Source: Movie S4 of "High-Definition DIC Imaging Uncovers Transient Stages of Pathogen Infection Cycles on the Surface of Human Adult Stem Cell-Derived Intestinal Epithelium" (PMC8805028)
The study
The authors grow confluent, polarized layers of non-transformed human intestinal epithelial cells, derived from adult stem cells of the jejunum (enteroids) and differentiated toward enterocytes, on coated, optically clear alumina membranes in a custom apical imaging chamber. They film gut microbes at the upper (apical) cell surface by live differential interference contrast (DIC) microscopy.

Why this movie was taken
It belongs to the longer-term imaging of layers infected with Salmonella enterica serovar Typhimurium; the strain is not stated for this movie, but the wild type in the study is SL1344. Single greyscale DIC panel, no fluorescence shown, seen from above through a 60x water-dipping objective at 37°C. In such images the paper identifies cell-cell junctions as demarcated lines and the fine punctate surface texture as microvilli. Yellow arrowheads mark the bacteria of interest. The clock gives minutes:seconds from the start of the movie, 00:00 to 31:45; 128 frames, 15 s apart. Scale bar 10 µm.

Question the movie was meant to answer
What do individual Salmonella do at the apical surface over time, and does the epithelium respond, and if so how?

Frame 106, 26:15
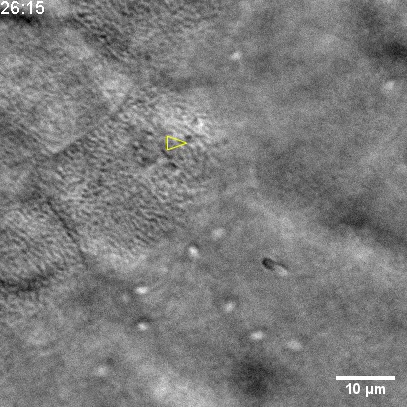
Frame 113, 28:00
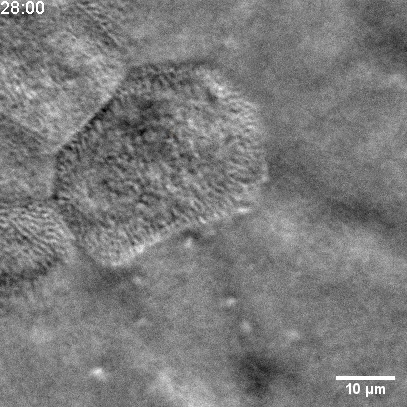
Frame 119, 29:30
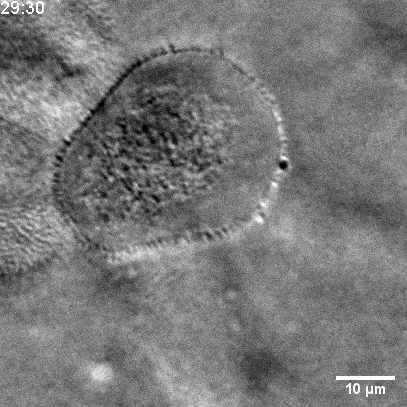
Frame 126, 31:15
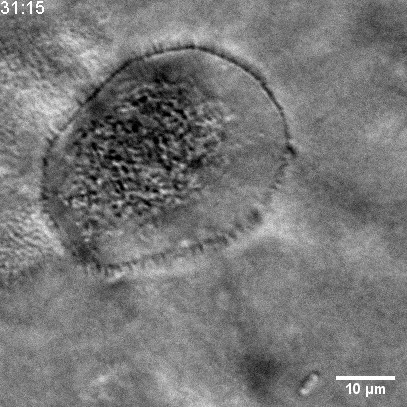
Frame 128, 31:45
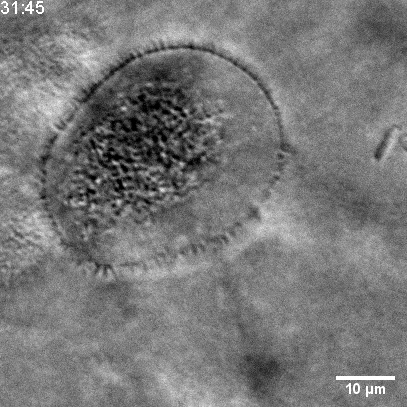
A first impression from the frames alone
The cell that ruffled stretches and balloons into a dome about 12 minutes later, then stops widening without bursting. Frames: its apical surface stretches from about 26:15, becomes a crisp polygon by 27:30-28:00, rounds by 29:00 and widens from about 36 to 42 µm by 31:15. It holds there to 31:45, closed and with contents in place. Neighbours stay blurred and shift much less, so refocusing alone cannot explain this. Established: infected enterocytes can be extruded, and gasdermin-dependent death can include swelling before lysis. Inference: this may be swelling that stalls before rupture, or an extrusion caught at its start. That the only cell seen to ruffle is also the only one seen to swell suggests a link, but this is one cell without a control.

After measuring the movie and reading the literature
The invaded gut cell is being extruded
In 1 of 1 filmed cases, the human gut lining cell that a Salmonella had pushed into rose above its neighbours about 12 minutes later and rounded into a dome, an expulsion that the authors themselves describe for this movie; swelling was not shown.

What could not be tested comes first. The movie has one focal plane and no dye, and it ends before the cell's fate is known, so volume gain, membrane integrity and final detachment are open. It holds one event: 1 of 1 cells with a large entry structure domed, and none of at least 7 other identifiable cells was seen to, most of them blurred by then.

What is seen is clear. The enterocyte in which a Salmonella raised a short-lived entry structure at 12:45-14:45 starts to stand out from the layer at about 26:00. It sharpens while bacteria and texture on neighbours fade, becomes a crisp polygon, then a rounded body edged with microvilli in profile. Its in-focus outline grows from about 780 µm² at 27:15 to about 1280 µm² at 31:15. Refocusing alone does not explain the change of shape.

The swelling reading fails its checks. Early outlines follow the apical face; from about 29:00 the plane cuts through the body below it, so a rising, rounding dome widens in section without gaining volume. The area outside the granular core stays about constant from frame 118 to 126. 'Then stops widening' rests on 45-60 seconds at the end of the file. My own first suggestion that the cell pushes neighbours outward also failed: those patches overlapped its rim, and clear patches move by 0.5-1.5 µm, no more than the cell's own drift.

The best explanation is extrusion of the invaded cell. That is what the authors report, in the text, in the movie caption and in Fig. 3D, which prints this very cell from arrival of the bacterium to the final dome. Fig. S3D supplies the control the first reader thought missing: 3, 4 and 6 extrusions per field per hour with wild type against 0, 0 and 2 with the invasion-deficient mutant. This supports a link with invasion in the population; cause in this one cell is inferred, and the death pathway is untested. One measurement does not fit the authors' description: neighbours mostly share an upward drift rather than closing in from all sides, though blur makes this weak evidence.

Enteroid papers I opened report expulsion of infected cells. The other three movies are too short or use another cell type. What is left as new is an outline measurement on one cell. I score it low: a real event, already shown and counted in the source paper.

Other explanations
(a) Real volume gain during extrusion, for example in inflammasome-driven death: about 20%, compatible with extrusion. FOR: the section still grows from 29:00 to 31:15, after the rim is in profile. AGAINST: the granule-free area stays about constant; rounding or a lower slice gives the same growth; no volume or dye measurement. (b) Swelling that stalls before rupture as a separate state: about 3%. AGAINST: the stall is under 1 min and ends with the file. (c) Refocusing alone: about 3%. AGAINST: polygon to rounded dome with microvilli in profile above blurred neighbours, starting from a cell level with them. Abrupt focus jumps do occur at 13:30-14:15, so later refocusing may contribute to the area values. (d) Extrusion unrelated to infection: about 10%; FOR: invG layers still gave 0, 0 and 2 events per field per hour. AGAINST: wild type gave 3, 4 and 6, and the domed cell is the one with the entry structure.

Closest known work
Nearest: PMC8805028 (opened; source): same cell, same event, named extrusion and counted with an invasion-deficient control; what is left as new is only the outline measurement. PMC7844539 (opened, passages): human enteroids expel Salmonella-containing cells, seen from about 60-90 min after injection; same fate, less resolved apical view. PMC11057982 (opened, passages): enteroid cells targeted by injection die in 30-60 min with shrinkage and blebbing, then expulsion; same end, different entry and reported shape change. PMC12239579 (opened, passages): invasion in human enteroids typically cut short by prompt inflammasome-driven death and extrusion. PMC7179941 (abstract only): caspase-1-dependent shedding of infected murine cells. PMC8072224 (not readable): known from title only.

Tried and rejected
Automatic outline of frames 108-115 rejected for overshooting the lower edge. 'Neighbours pushed outward', in my first report, rejected: patches overlapped the rim. 'A clear zone opens', also in my first report, rejected: its area is about constant. Inward neighbour movement tested: mostly a shared upward drift; inconclusive where blur lowers correlation. The tracker passed a synthetic shift test. Areas from Fig. 3D outlines in a check used a misread scale bar and are not used; figure and movie bars agree. Other movies rejected as controls.

